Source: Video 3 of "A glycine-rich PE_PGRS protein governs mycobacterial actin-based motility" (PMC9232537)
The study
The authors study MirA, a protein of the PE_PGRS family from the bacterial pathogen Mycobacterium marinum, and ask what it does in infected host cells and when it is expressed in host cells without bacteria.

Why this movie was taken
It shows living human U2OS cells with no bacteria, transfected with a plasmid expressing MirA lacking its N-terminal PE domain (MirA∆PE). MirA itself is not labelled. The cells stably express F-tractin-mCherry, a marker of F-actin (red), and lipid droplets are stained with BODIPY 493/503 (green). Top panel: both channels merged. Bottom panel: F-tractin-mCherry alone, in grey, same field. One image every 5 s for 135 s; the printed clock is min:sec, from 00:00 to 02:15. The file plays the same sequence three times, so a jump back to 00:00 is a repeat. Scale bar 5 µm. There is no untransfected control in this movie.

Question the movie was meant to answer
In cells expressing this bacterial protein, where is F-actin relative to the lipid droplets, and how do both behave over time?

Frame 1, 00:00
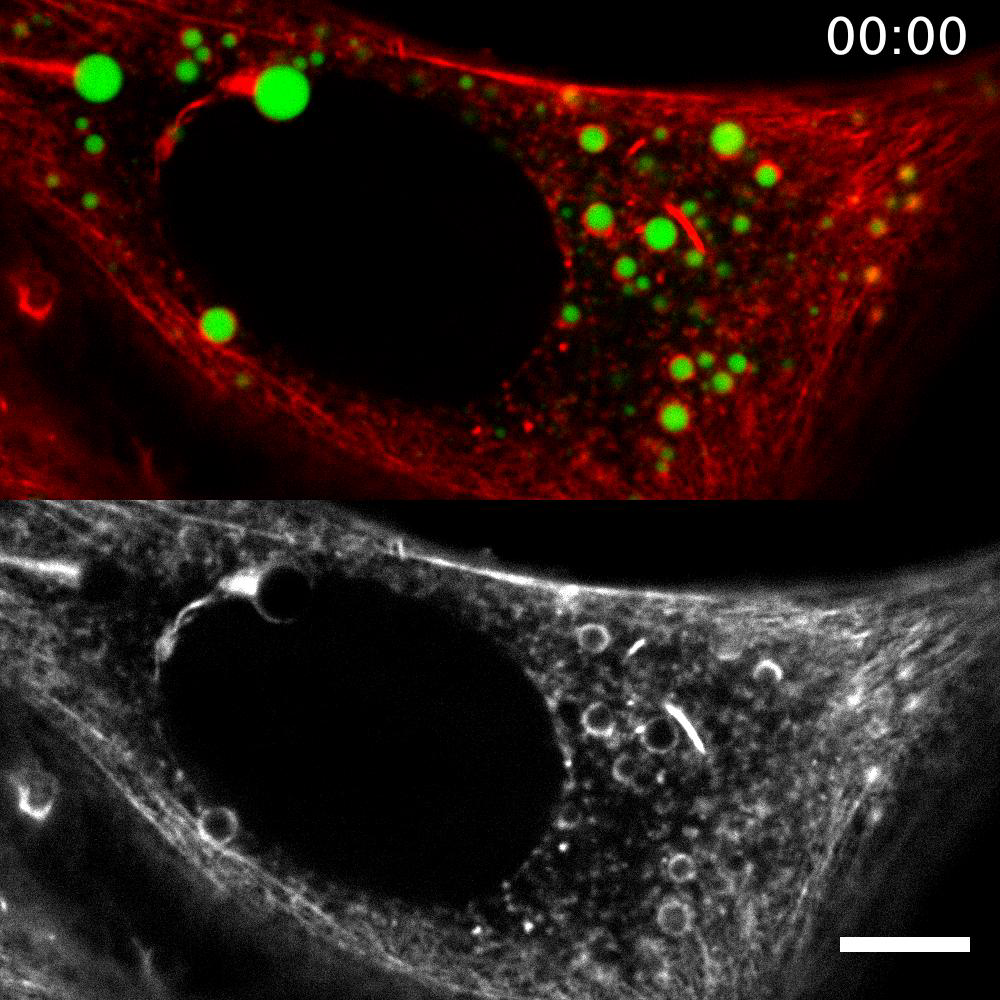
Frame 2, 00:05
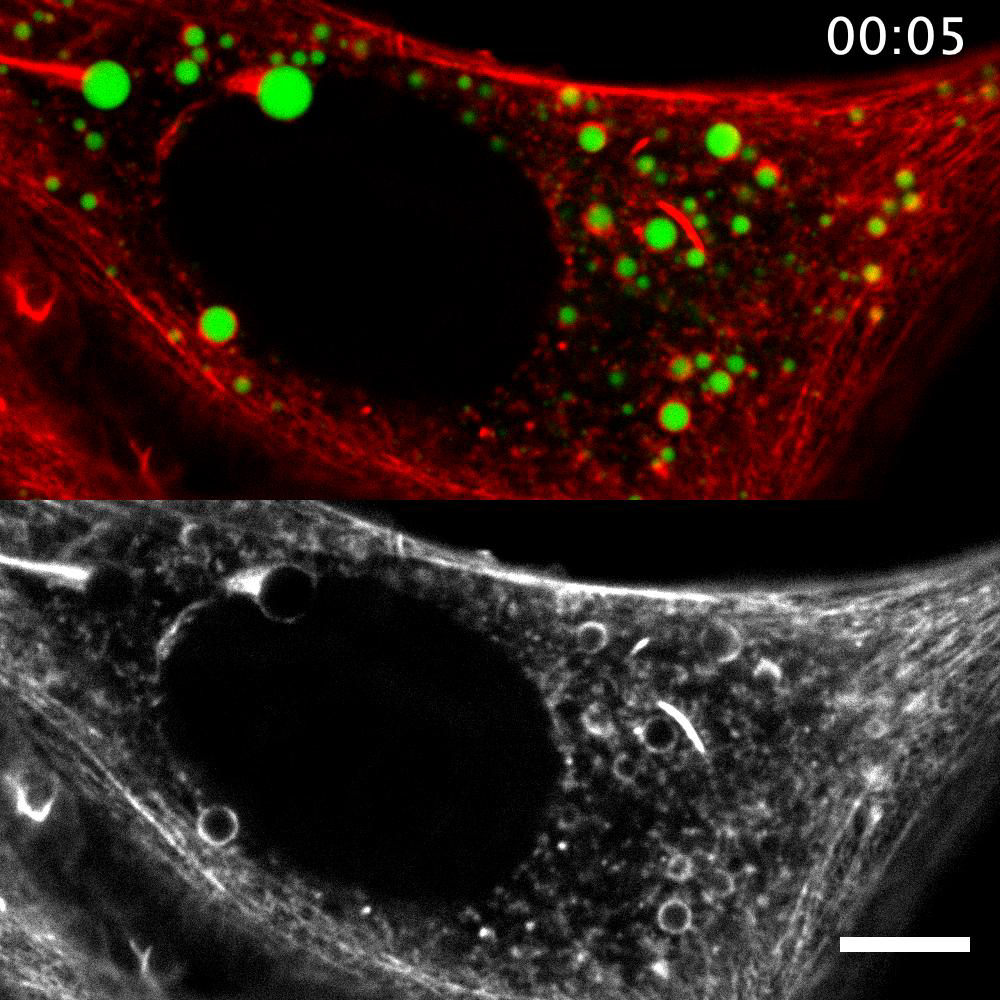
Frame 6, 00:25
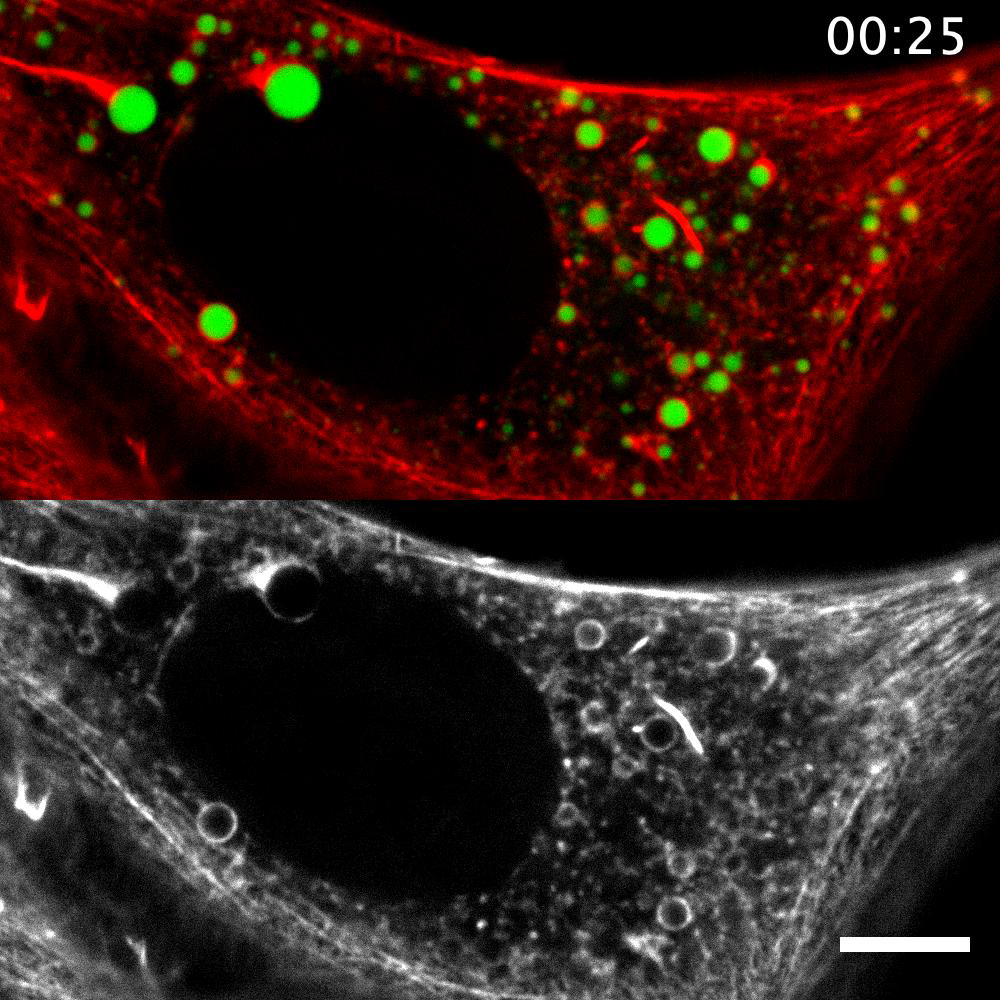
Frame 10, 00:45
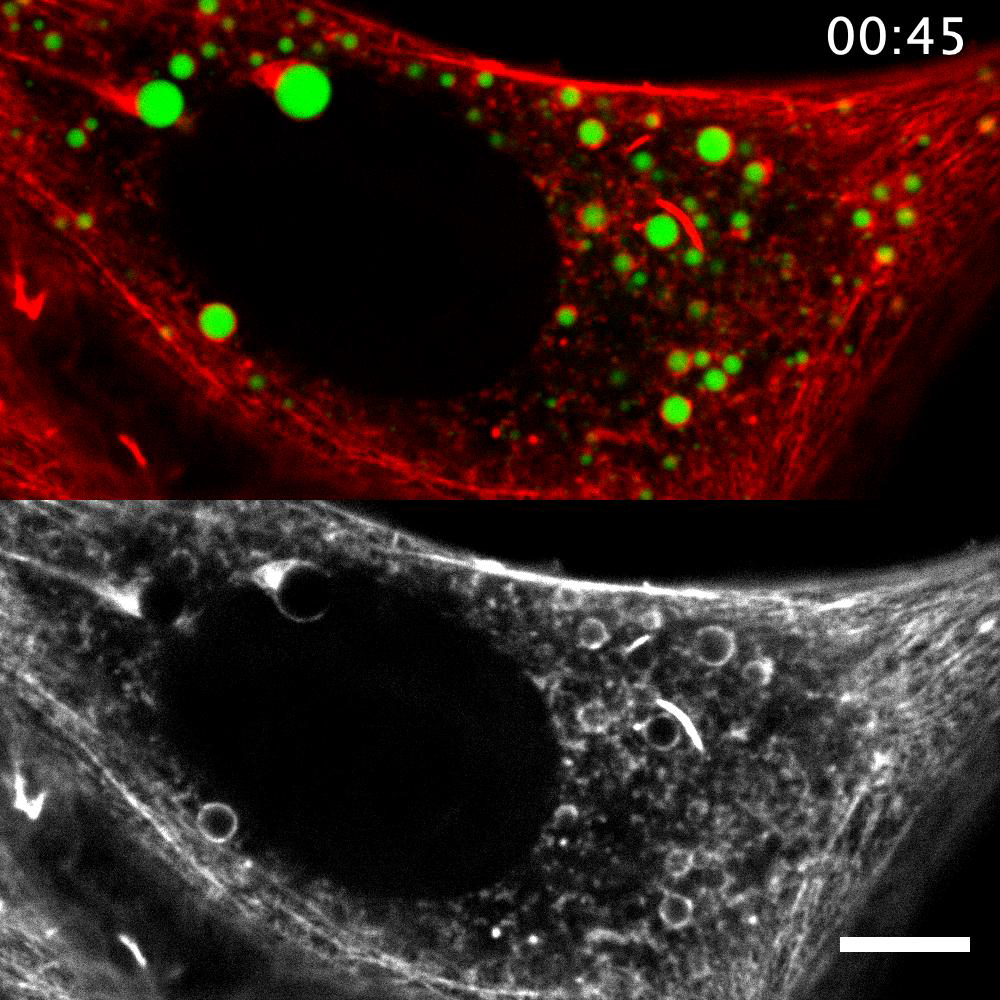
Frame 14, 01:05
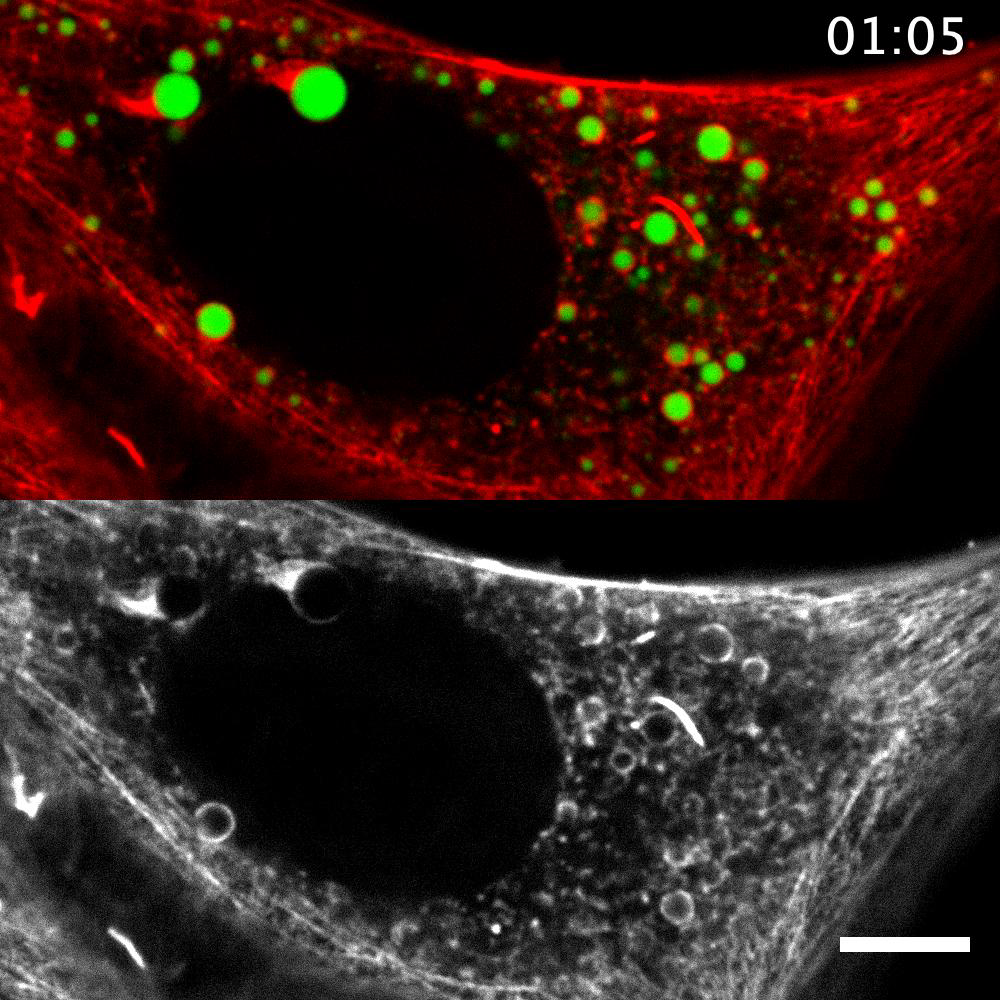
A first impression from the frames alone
A small droplet with no early tail makes one slow, persistent run as long as the large tailed droplet's, and shows an actin wedge only near the end. Followed frame to frame, the droplet that shows an F-tractin wedge from about 02:00 appears to be the same dim droplet visible from 00:00. It passes a neighbour near 00:45-00:50, follows the bundle, then turns toward the nucleus. By eye the path is about 6 µm. The speed stays near 3 µm/min from about 00:20 to 02:05 with no obvious pauses or reversals. The notes saw this only in pieces and called the tail-less part probable motor transport. Microtubule motors typically give faster, stop-and-go, bidirectional runs, so slow smooth movement at the speed of the tailed droplets fits actin pushing by a tail too thin, or too far out of focus, to see against the bundle. If so, propulsion is not limited to the largest droplets and visible tails undercount it. Slow transport along the actin bundle by myosin is an alternative.

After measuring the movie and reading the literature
Small lipid droplet moves with faint actin behind
One small fat droplet in a cell making the bacterial protein MirA glides steadily for about 6 µm, and although it looks tail-less for most of the run, measurement shows a faint patch of actin just behind it from the start, so it is most likely an ordinary actin-driven droplet whose tail is hard to see.

What cannot be tested comes first. The movie has no inhibitor, microtubule label, depth information or control cell, so what drives this droplet is inferred. All of it is one droplet in one cell.

The movie shows a human cell making the bacterial protein MirA without its PE domain, droplets green, F-actin red. The reader proposed that one small droplet travels as far as a large tailed one, tail-less until late, and that tails undercount propelled droplets.

The run is real. The droplet is found in 28 of 28 frames. It never steps more than 10.6 px and comes no closer than 24 px to the neighbour it passes, so they did not swap. It covers about 6.3 µm at 3.0 ± 0.9 µm/min without reversal, against 6.1 µm and 2.7 µm/min for the first large tailed droplet.

The 'no early tail' part does not hold. Actin just behind the droplet exceeds the same place a few frames earlier and later in 28 of 28 frames, by 26-34 grey levels before the wedge and 69 after, above 36 of 36 displaced copies of the path in each window. The visible wedge rises from 01:35, not 02:00. Loss of focus against the bright bundle hides part of the tail in mid-run, but not in frames 2-8, where the droplet is fairly sharp and the actin is still weak.

Other small droplets agree only in part. Rear-biased actin beats each droplet's own controls in 8 of 12 faster droplets and 9 of 47 slow ones. So it goes with movement, but 4 of 12 lack it and it does not guarantee a run. In the target, speed did not rise with rear actin and fell at the end.

The best explanation is ordinary actin-driven motion with a weak tail, about 75%. A motor for the early part, or myosin on the bundle, remains possible.

That small droplets are propelled is already in the source paper: it measured only droplets of about bacterial width (printed 0.35-0.75 µm), and this one looks 0.4-0.5 µm wide. Its mean speed is 13 µm/min, faster than here. Fig. 6 and Supplementary Fig. 8 show no motion data. Slow comets are known: Toca-1/N-WASP vesicles move near 3.6 µm/min (PMC2921345). What is left is modest: in one droplet, actin too faint to notice by eye follows a slow run.

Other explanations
(1) Microtubule motor for the early part, actin later: about 10%. For: droplets move directionally on microtubules (PMC4446796); early tail weak even in fair focus. Against: no reversal at 5 s sampling, about 3 µm/min, actin behind from the start. (2) Myosin on the bundle: about 8%. For: follows the bundle for part of the path. Against: crosses and leaves it at similar speed. (3) Passive carriage by flow or bundle: about 5%. For: patch flow of 1-2 px/frame at frames 3 and 9. Against: elsewhere before frame 22 it is near zero while the droplet moves 4-8 px/frame; neighbour drifted only about 1 µm. (4) Identity swap: about 1%, refuted by 24 px separation vs 10.6 px largest step. (5) Bleed-through: about 1%; it would be centred, and the excess persists when BODIPY is dimmest.

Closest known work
PMC9232537 (source, opened): same phenomenon, small droplets on actin tails; differs in about 4-fold higher mean speed and no mention of faint tails. PMC2921345 (opened): Toca-1/N-WASP vesicles at about 60 nm/s (3.6 µm/min) with an actin comet behind; similar speed and N-WASP, different cargo, no bacterial protein. PMC4446796 (opened): directional droplets on microtubules, dispersion nocodazole-sensitive; the rival mechanism. PMC5380971 (opened in part): F-actin and myosin IIa on droplets, about dissociation. PMC2738636 (not opened, search hit). Left as new: only the remark that one slow runner carries actin too weak to notice by eye.

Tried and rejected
Raw rear-minus-front F-tractin was ambiguous, slightly negative at frames 16-18, because of the bundle. The circular time-shift control wrapped across the movie and was replaced by local-time plus displaced-path controls. Front deficit in frames 1-6 is partly a local dark area, so the rear signal is relied on. Patch flow in frames 23-28 follows the wedge and is not a flow control. My first claim that focus alone hides the tail was narrowed: frames 2-8 are well enough focused. Speed comparison with Movies 1-2 dropped: droplets unlabelled, scale not checked. Searches found no closer paper.

